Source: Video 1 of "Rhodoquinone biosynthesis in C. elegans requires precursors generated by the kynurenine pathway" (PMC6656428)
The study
The authors use C. elegans to study rhodoquinone, an electron carrier that parasitic worms use when oxygen is scarce. Potassium cyanide (KCN), which inhibits Complex IV of the electron transport chain, stands in for low oxygen. They test mutants and drugs with an image-based measure of worm movement.

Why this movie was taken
It compares two strains after a long cyanide treatment. L1 larvae were kept in 200 µM KCN for 18 h, then the KCN was diluted 6-fold with M9 buffer and the wells were imaged on a Phenalysys Parallux 2, one raw image per second. Left well, red outline: wild type (N2). Right well, blue outline: kynu-1(tm4924), a loss-of-function mutant in kynureninase, an enzyme of tryptophan breakdown. Worms are the dark marks on white. Below, a graph plots the moving average of each whole well's raw fractional mobility score (0 to 0.3) against time in minutes, in the matching colour. No scale bar; playback is sped up.

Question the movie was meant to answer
How much do the worms of each strain move after the cyanide is diluted, and does this change over time?

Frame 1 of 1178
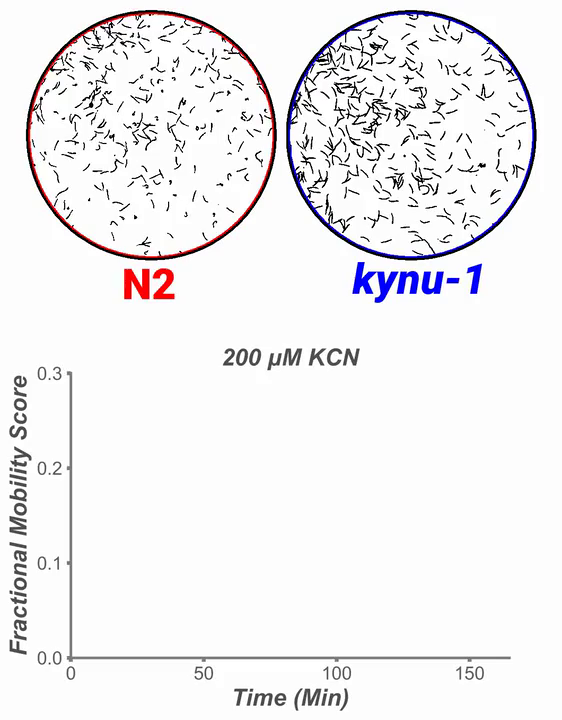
Each well holds hundreds of L1 larvae, whose swimming depends on body-wall muscle burning ATP under motor neuron control. With oxygen available, mitochondria pass electrons through ubiquinone and Complexes III and IV to oxygen, pumping the protons that drive ATP synthesis. Cyanide blocks Complex IV, so that route backs up. From other work, worms can then load Complex I's electrons onto rhodoquinone, which gives them to fumarate as Complex II runs in reverse; Complex I keeps pumping, and some ATP is still made. Kynureninase helps produce 3-hydroxyanthranilate, a source of rhodoquinone's ring, so kynu-1 larvae should lack this bypass. Diluting KCN to about 33 µM lets cyanide leave Complex IV, testing which larvae kept their cells sound enough through 18 h to move again.

At this starting point, kynu-1 larvae lie mostly as straight or gently bowed rods, while N2 larvae include more short, hooked or curled bodies. Straightness would fit paralysis and bending would fit some muscle activity, but one still cannot show movement, and the mobility graph is still empty. The kynu-1 well is more crowded, probably from loading, so worm number says nothing about survival. Neither strain can yet be called recovering or dead.

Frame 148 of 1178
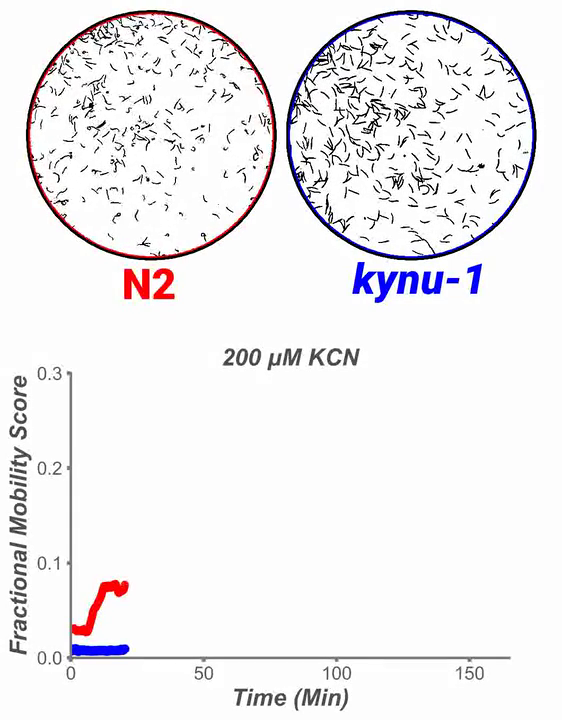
N2 larvae are starting to power their muscles again, while kynu-1 larvae remain immobile. N2 mobility holds near 0.03 for about 6 minutes, climbs to about 0.075 by 12 minutes, then levels off through 20. Many N2 bodies change place and posture, some bending into hooks or rings, although others, such as a small group near the lower rim, stay put. Recovery is therefore uneven, and the score cannot separate more larvae moving from each moving harder. The lag probably reflects cyanide leaving the tissues and Complex IV, then electron flow to oxygen rebuilding ATP for muscles and neurons.

The kynu-1 larvae keep nearly the same positions and postures, with mobility flat near 0.01, probably close to background. This supports reading their straightness as paralysis. They received the same dilution, so they probably spent the 18 h with too little ATP to protect their cells, as expected without rhodoquinone. Death and slower recovery both remain possible.

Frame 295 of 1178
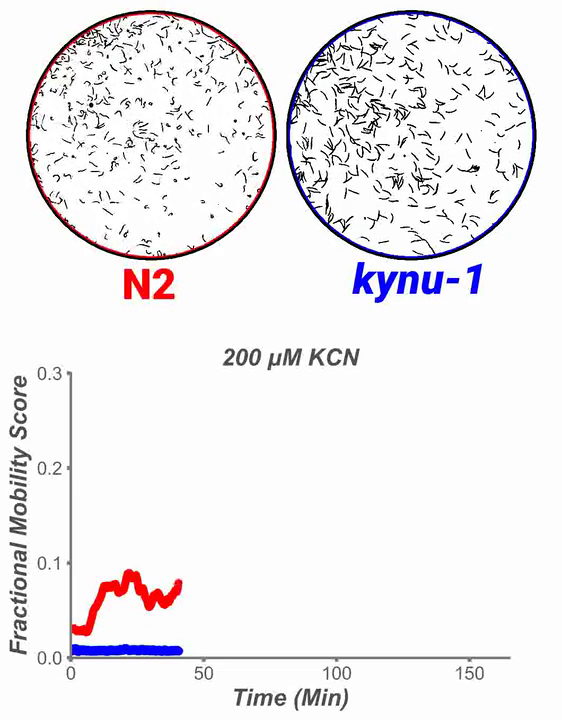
N2 larvae keep moving, but the population's recovery has stalled at a partial level because some larvae have gone quiet again. Mobility peaks near 0.09 at about 22 minutes, sags to roughly 0.055 at 29 and again at 35, and returns to about 0.075 at 40, so there is little net gain. Larvae changing place between images about 17 seconds apart fall from roughly 16% to 12%, and the drop appears in all four quarters of the well, so chance in one busy patch is unlikely to explain it. N2 bodies still alternate between rods, hooks and tight coils. The group near the lower rim that had stayed put is rearranged by the end, so those larvae were either late to wake or were pushed by active neighbours.

Residual cyanide probably still holds back some Complex IV, and early swimmers may be spending ATP faster than muscle and neurons can rebuild it. Pausing together after a shared cue is also possible; one well cannot decide.

The kynu-1 larvae remain fixed in place, with mobility flat near 0.01. Forty minutes without any upturn makes a brief delay less likely, but still cannot separate death from slow recovery.

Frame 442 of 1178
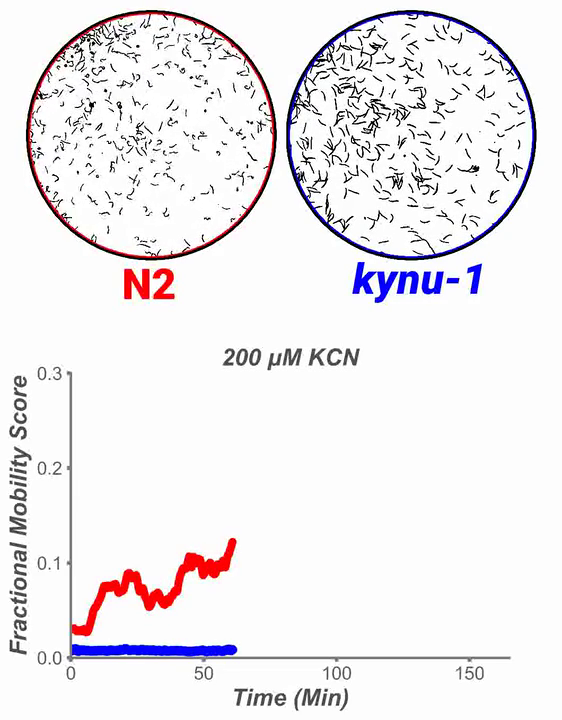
N2 larvae have broken out of their stall: mobility rises from about 0.08 to 0.105 by 45 minutes, slips to about 0.09, then turns up to 0.12 at 61 minutes, a new high. The earlier levelling-off was therefore a pause, not the limit of their recovery. Bodies across the N2 well keep changing position and bend, so the gain comes from many larvae, though it could mean more larvae active or stronger bouts in each.

A second climb so long after dilution suggests slower steps than simple washout. HCN can escape from near-neutral buffer, and C. elegans is known to detoxify cyanide enzymatically, so Complex IV inhibition may still be easing. Muscle and neurons may also be restoring ATP and ion gradients. The score cannot tell these apart.

The kynu-1 larvae hold the same positions and postures, with mobility still near 0.01. An hour without response makes lasting damage more likely, but does not prove death.

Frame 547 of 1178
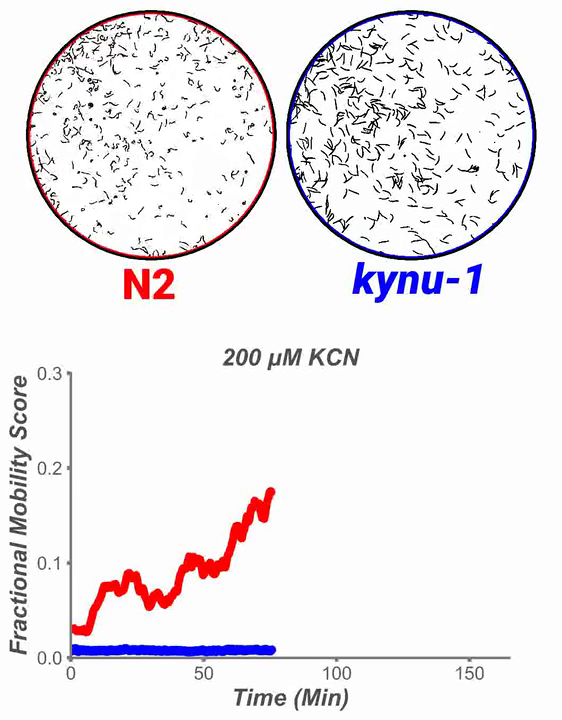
N2 larvae are now in the largest sustained gain of their recovery: mobility climbs from about 0.12 to 0.175 in 15 minutes, with brief dips near 64 and 72 minutes that are quickly regained. Movement increases in every quarter of the well, and some larvae hold S-shaped bends, the posture expected when motor neurons drive opposite muscle sides along the body. Nerve and muscle therefore still work together after 18 h in cyanide, at least in part of the population.

More larvae are joining in: those changing place between images about 17 seconds apart go from about 19% just before this stretch to 28% by its end, and each moving larva also shifts somewhat further. This fits more of them crossing the energy threshold for swimming. As Complex IV is freed, extra ATP could restore ion pumping and calcium handling, allowing longer or stronger bouts. Active larvae may also nudge idle neighbours, adding slightly to the score.

The kynu-1 larvae keep their positions and postures, with mobility near 0.01. The strains are diverging because N2 improves, not because kynu-1 declines; lasting damage looks likelier, but death remains unproven.

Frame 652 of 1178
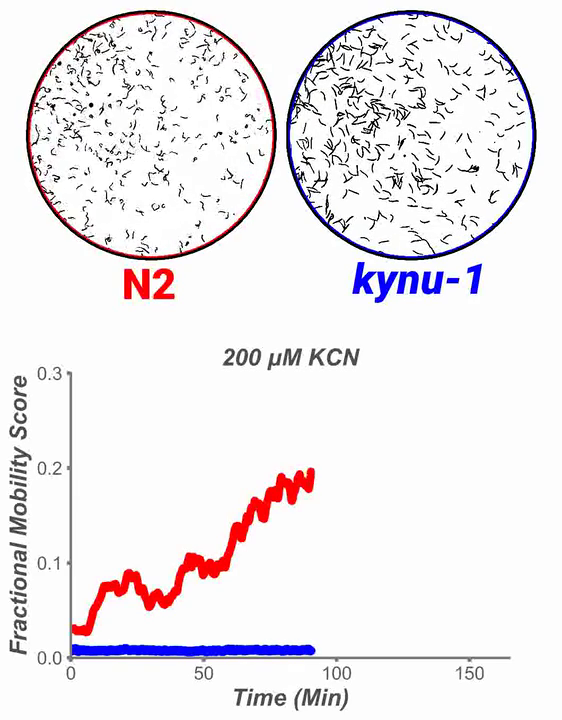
N2 larvae are still regaining movement, but more slowly: mobility rises only from about 0.175 to 0.19 between 76 and 90 minutes, roughly a third of the previous gain. Larvae across the well keep changing place and switching between rods, hooks and S-bends, so motor circuits and muscle remain active, and about a third now move between images 17 seconds apart. The slowing may mean that most larvae able to restart quickly have done so, or that residual cyanide still limits ATP supply. The trace has not yet clearly flattened.

Dips near 83 and 89 minutes reverse within minutes, too fast for damage and repair. From other work, C. elegans in liquid alternates swimming with quiet spells lasting several minutes (PMC2834598). With only a few hundred larvae, independent bouts that long would leave swings of this size, and the 83-minute dip comes mainly from one quarter of the well, as expected if larvae there happened to pause.

The kynu-1 larvae keep their positions and postures near 0.01. After 90 minutes without a response, slow recovery becomes harder to defend, but these images cannot test viability.

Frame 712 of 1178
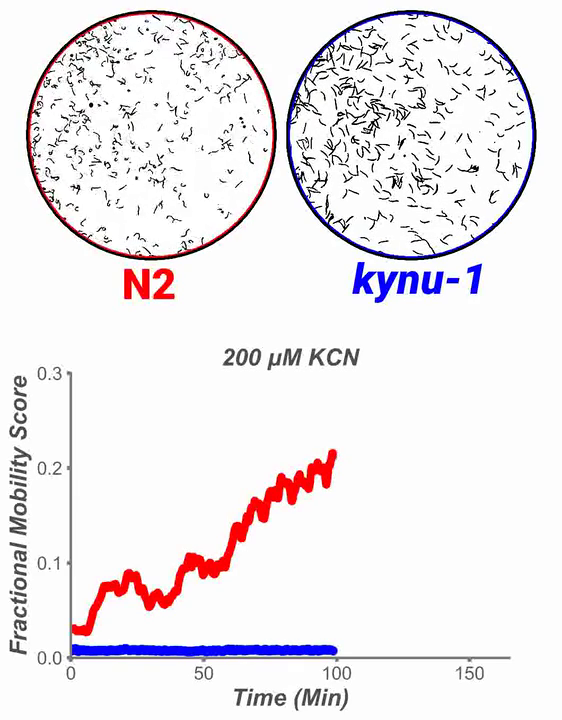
N2 larvae are still gaining movement at about the same slow pace. Mobility reaches about 0.205 near 93 minutes, slips to 0.185 by 96, then rebounds to a new high near 0.215 at 98 to 99. N2 larvae keep redistributing through the well and forming S-bends, hooks and rings, so muscle and motor circuits are sustaining work rather than spending a brief ATP reserve. Complex IV is probably supplying more of that ATP as inhibition eases, though the score cannot show which respiratory route is in use.

The last three dips are six or seven minutes apart, which might suggest larvae answering a recurring disturbance. But the parts of the well that slow down differ each time: the 96-minute dip is confined largely to two of its quarters while another speeds up. Local, unsynchronised bouts of swimming and rest therefore explain the fluctuations better than a cue felt by the whole well.

The kynu-1 larvae keep their positions and postures near 0.01, with no sign of delayed recovery.

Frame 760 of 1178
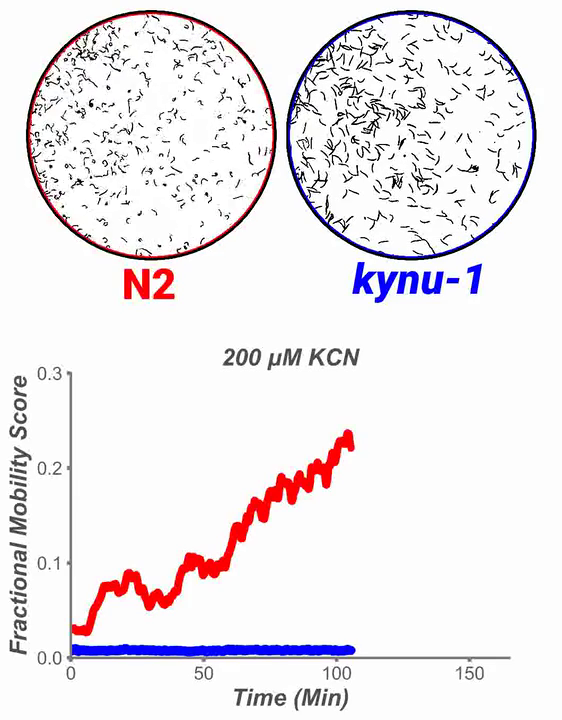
N2 larvae are still recovering. Mobility rises from about 0.215 at 99 minutes to a new high near 0.235 at 104, then slips to about 0.225. The recent peaks and troughs have mostly stepped upward, a sign that the well's underlying activity is growing beneath the fluctuations, and larvae moving between images 17 seconds apart now make up about 40%. N2 larvae keep redistributing and switching among hooks, rings and S-bends, so muscle contraction and relaxation, both ATP-dependent, are being sustained. Continued easing of Complex IV inhibition probably contributes, alongside cell repair. Without an untreated N2 well, the score cannot show how close they are to normal swimming, or whether energy supply is what still limits them.

The kynu-1 larvae keep their positions and postures near 0.01. N2 swimming shows that the diluted cyanide permits movement in larvae that can make rhodoquinone, which need not hold for the mutants. From other work, however, fresh larvae in about 50 µM KCN or less slow and then recover without relying on rhodoquinone (PMC8659336), so leftover cyanide alone is an unlikely reason for the mutants' silence, although larvae weakened by 18 h might tolerate it less.

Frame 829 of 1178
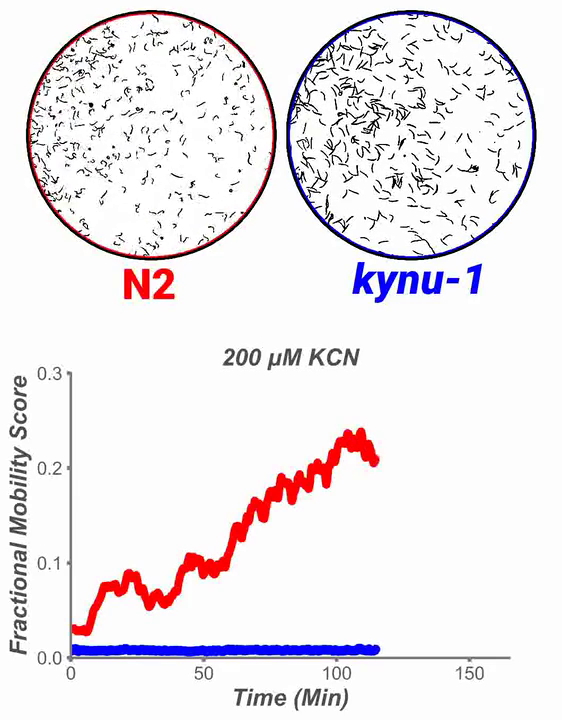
N2 larvae have stopped gaining movement for now. Mobility returns to about 0.235 near 109 minutes, level with the previous peak, then falls in two steps to about 0.205 by 114, with a brief rebound between. The fall shows in most of the well rather than one patch. The larvae still redistribute and switch among hooks, S-bends and rings, so muscle and motor circuits have not shut down; slightly fewer larvae are moving at any moment, and each may be swimming less.

Easing of Complex IV inhibition may no longer be what limits movement. These larvae probably have no food in M9, and from other work anaerobic metabolism draws heavily on glycogen, so fuel or muscle fatigue could now matter. Rest bouts are also possible, and the early stall was followed by renewed climbing, so this is not yet a plateau.

The kynu-1 larvae remain fixed near 0.01, so even after N2's decline the gap is about twenty-fold.

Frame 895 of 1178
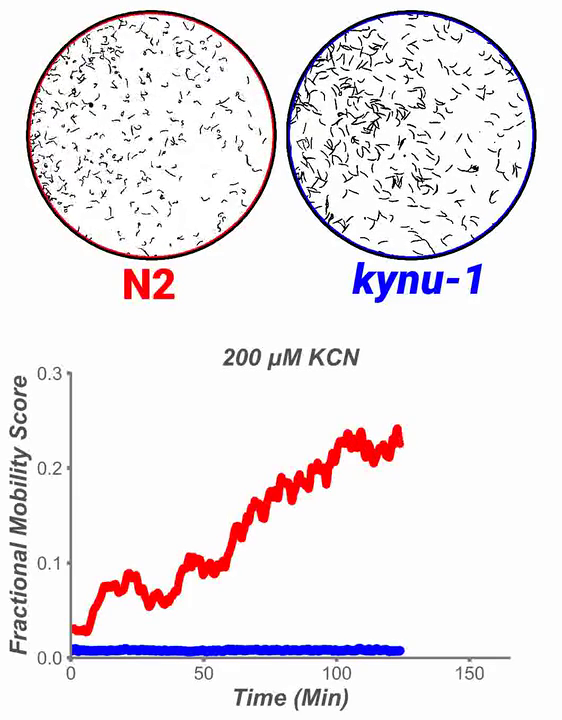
N2 larvae have regained the movement they lost, so the decline to 115 minutes was not the start of a collapse. Mobility recovers to about 0.225 by 118, dips to 0.21 at 120, then reaches about 0.24 at 123, level with the earlier peak, before slipping to 0.225. The larvae keep redistributing and switching among rods, hooks and S-bends, so muscle and motor circuits can still raise their output. This weakens my suggestion of exhausted fuel or lasting muscle fatigue.

For about 20 minutes the score has swung between roughly 0.205 and 0.24 with little net gain. ATP supply and use may be nearing balance, or most larvae able to recover may now be swimming in bouts. Residual cyanide could also set the ceiling. The early stall lasted even longer before climbing resumed, so this plateau is provisional.

The kynu-1 larvae keep their positions and postures near 0.01, still showing no recovery after two hours.

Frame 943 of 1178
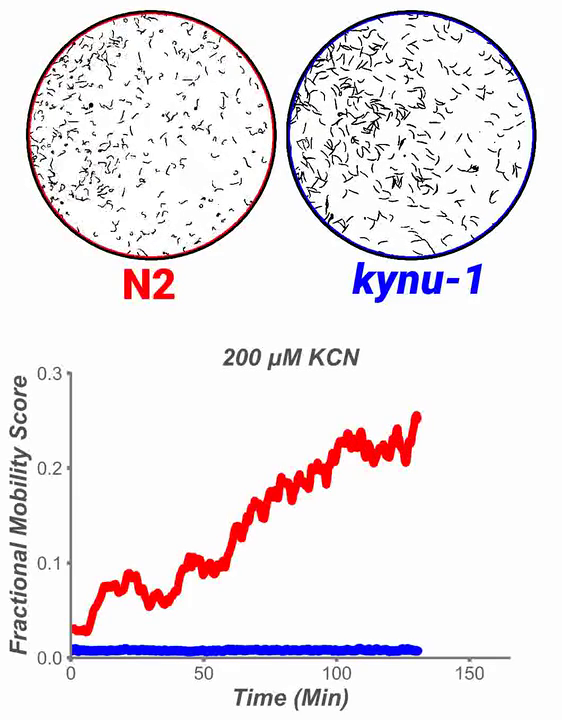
N2 larvae briefly reach their highest activity so far. Mobility first falls to about 0.205 at 126 minutes, then climbs to about 0.255 by 130, while larvae keep changing place and switching between rods, hooks and S-bends. So muscle and energy supply can support output above the earlier 0.24, at least for a moment.

A rise of 0.05 in four minutes is probably too quick for fresh cell repair across the population. More likely, larvae whose muscle and neurons had already recovered happened to swim in the same few minutes: three quarters of the well speed up, by unequal amounts, while the fourth slows slightly, which argues against one cue felt by every larva. The trough only matches the one at 114 minutes, so the peak has risen but the floor has not; renewed recovery needs a sustained higher level.

The kynu-1 larvae keep their positions and postures near 0.01, and still do not respond.

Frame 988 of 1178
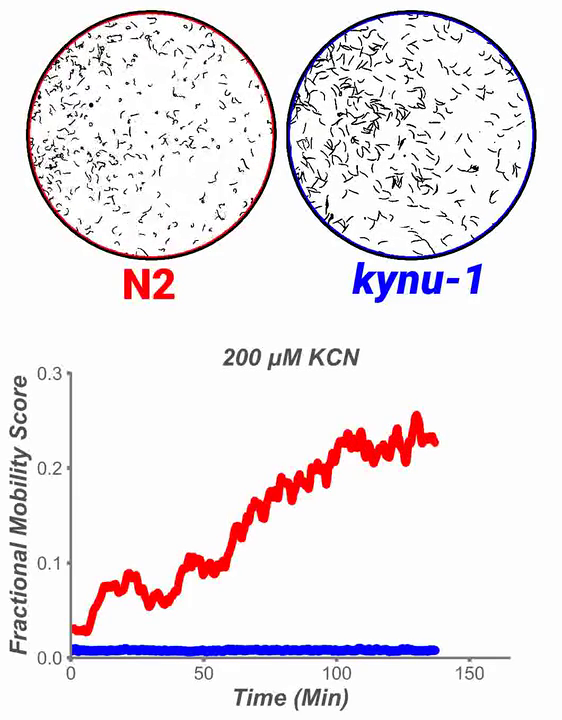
N2 larvae are holding their recovered activity, but the surge at 130 minutes was a brief burst. Mobility falls from about 0.255 to 0.225 within roughly two minutes, then stays near 0.23 until 137. Larvae across the well keep changing place and switching between rods, hooks and S-bends, so muscle and motor circuits remain engaged. So quick a fall that then stops fits a shift in swimming behaviour better than returning Complex IV block or an ATP collapse. The slowing comes almost entirely from one quarter of the well while the others hold steady, so a local group of larvae probably paused after an active spell, rather than the whole population falling out of step.

Since about 104 minutes the level has changed little overall, so ATP supply and use may be near balance. The latest steadiness is too short to show a raised floor.

The kynu-1 larvae keep their positions and postures near 0.01, still without any response.

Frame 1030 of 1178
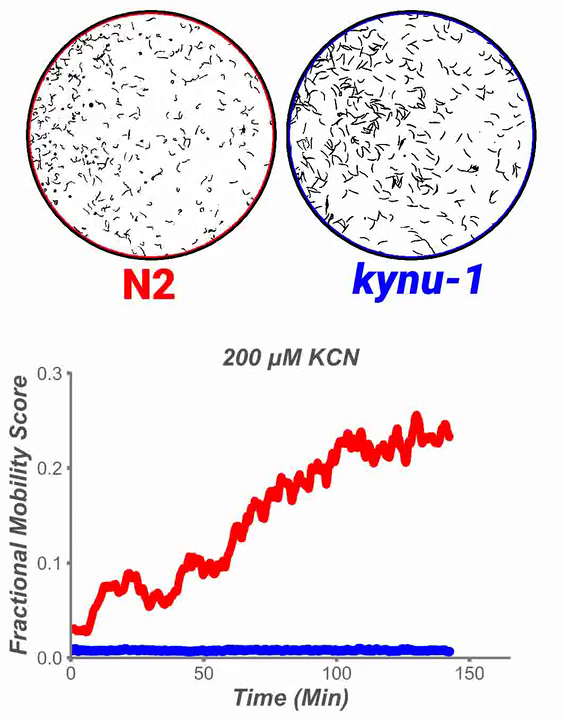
N2 larvae keep their motor system working at the recovered level, with a hint that its lower limit is edging up. Mobility rises from about 0.225 at 137 minutes to 0.245 at 141, then eases to 0.235, while larvae across the well keep changing place and switching between rods, hooks and S-bends. Since the burst at 130 the score has not dropped below about 0.225, whereas the troughs at 115 and 126 reached 0.205. That is the raised floor I said was missing, though 13 minutes and a shift of 0.02 are modest evidence.

If it holds, a few late larvae may be joining in, or pauses may be shorter, as the last Complex IV inhibition eases or ion gradients are restored. A chance run of overlapping swimming bouts would look the same. Either way, the gain is far slower than between 60 and 100 minutes, so most of the recovery is probably done.

The kynu-1 larvae keep their positions and postures near 0.01.

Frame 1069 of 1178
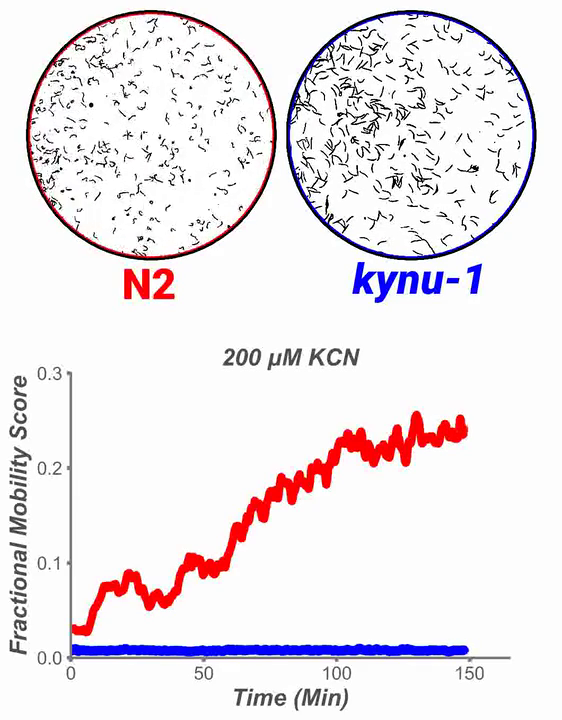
N2 larvae are sustaining their recovered activity, and the higher lower limit I tentatively proposed has lasted a little longer. Mobility stays near 0.23 to 0.24 until about 146 minutes, jumps to 0.25 at 147, then settles near 0.24. It has now gone about 18 minutes since the burst at 130 without returning to the earlier troughs near 0.205. Larvae throughout the well keep changing place and posture, so muscle and motor circuits are still being supplied with ATP.

The jump takes about a minute, which suggests overlapping swimming bouts rather than new repair, and it does not exceed the peak at 130. The steadier level could reflect shorter pauses or a few late larvae joining in, but ATP supply and use are probably close to balance.

The kynu-1 larvae keep their positions and postures near 0.01, so nearly two and a half hours have brought no measurable return of movement.

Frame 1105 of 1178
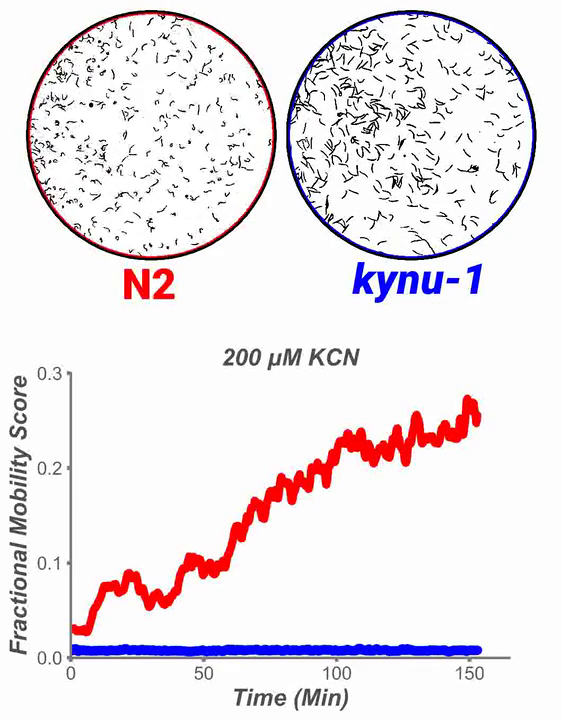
N2 larvae reach their highest activity yet: mobility jumps from about 0.24 at 147.5 minutes to about 0.27 by 150, holds there briefly, then falls to about 0.25. The jump takes a minute or two and comes mainly from one quarter of the well, so, as with the burst at 130, it probably reflects larvae with working muscle and neurons happening to swim in the same bout, not sudden repair. Unlike that burst, its fall stops above the earlier resting level, and the troughs have risen from about 0.21 at 126 to 0.25 now. About half the larvae now move between images 17 seconds apart, up from about 40% near 105 minutes. My view that ATP supply and use were close to balance therefore looks premature: slow recovery probably continues, at least partly through more larvae being active at any moment, whether late starters or larvae pausing less as the last Complex IV inhibition eases. Three minutes after a peak is too short to confirm a new level.

N2 larvae keep changing place and bend throughout the well, while kynu-1 larvae stay fixed near 0.01, so whatever still benefits N2 brings them no detectable movement.

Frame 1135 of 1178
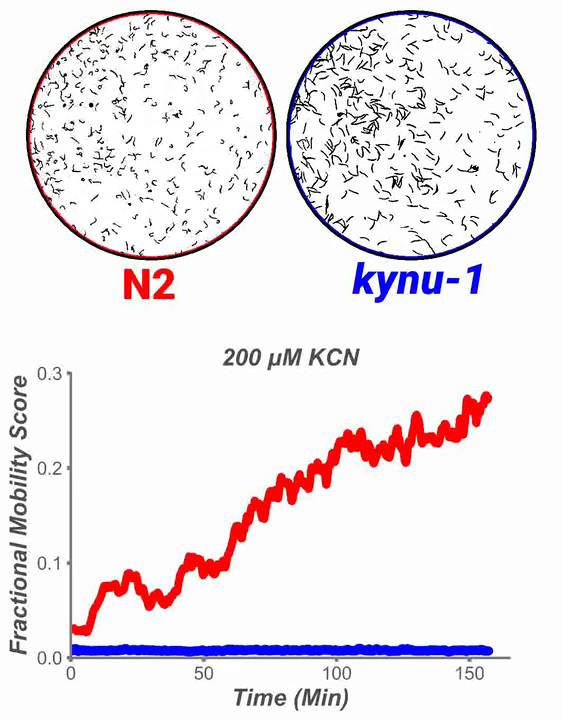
N2 larvae are still adding movement, which supports slow recovery continuing beyond two and a half hours. Mobility climbs from about 0.255 at 153 minutes to 0.265, then to about 0.275 near 156, and ends just below that. The new high barely exceeds the spike at 150, but the population reached it over three or four minutes, and the dip between the two stopped near 0.25, about the height of earlier peaks. Larvae throughout the well keep changing place and switching between rods, hooks and S-bends, and three of the well's quarters speed up while the fourth holds, so the gain is not confined to one cluster.

More larvae are moving at any moment, a little over half, as shorter pauses or a few late starters would produce, probably as ATP supply still improves, whether from the last easing of Complex IV inhibition or from restored ion gradients. Another run of overlapping swimming bouts remains possible until the level holds.

The kynu-1 larvae keep their positions and postures near 0.01, leaving N2 more than twenty-five-fold higher.

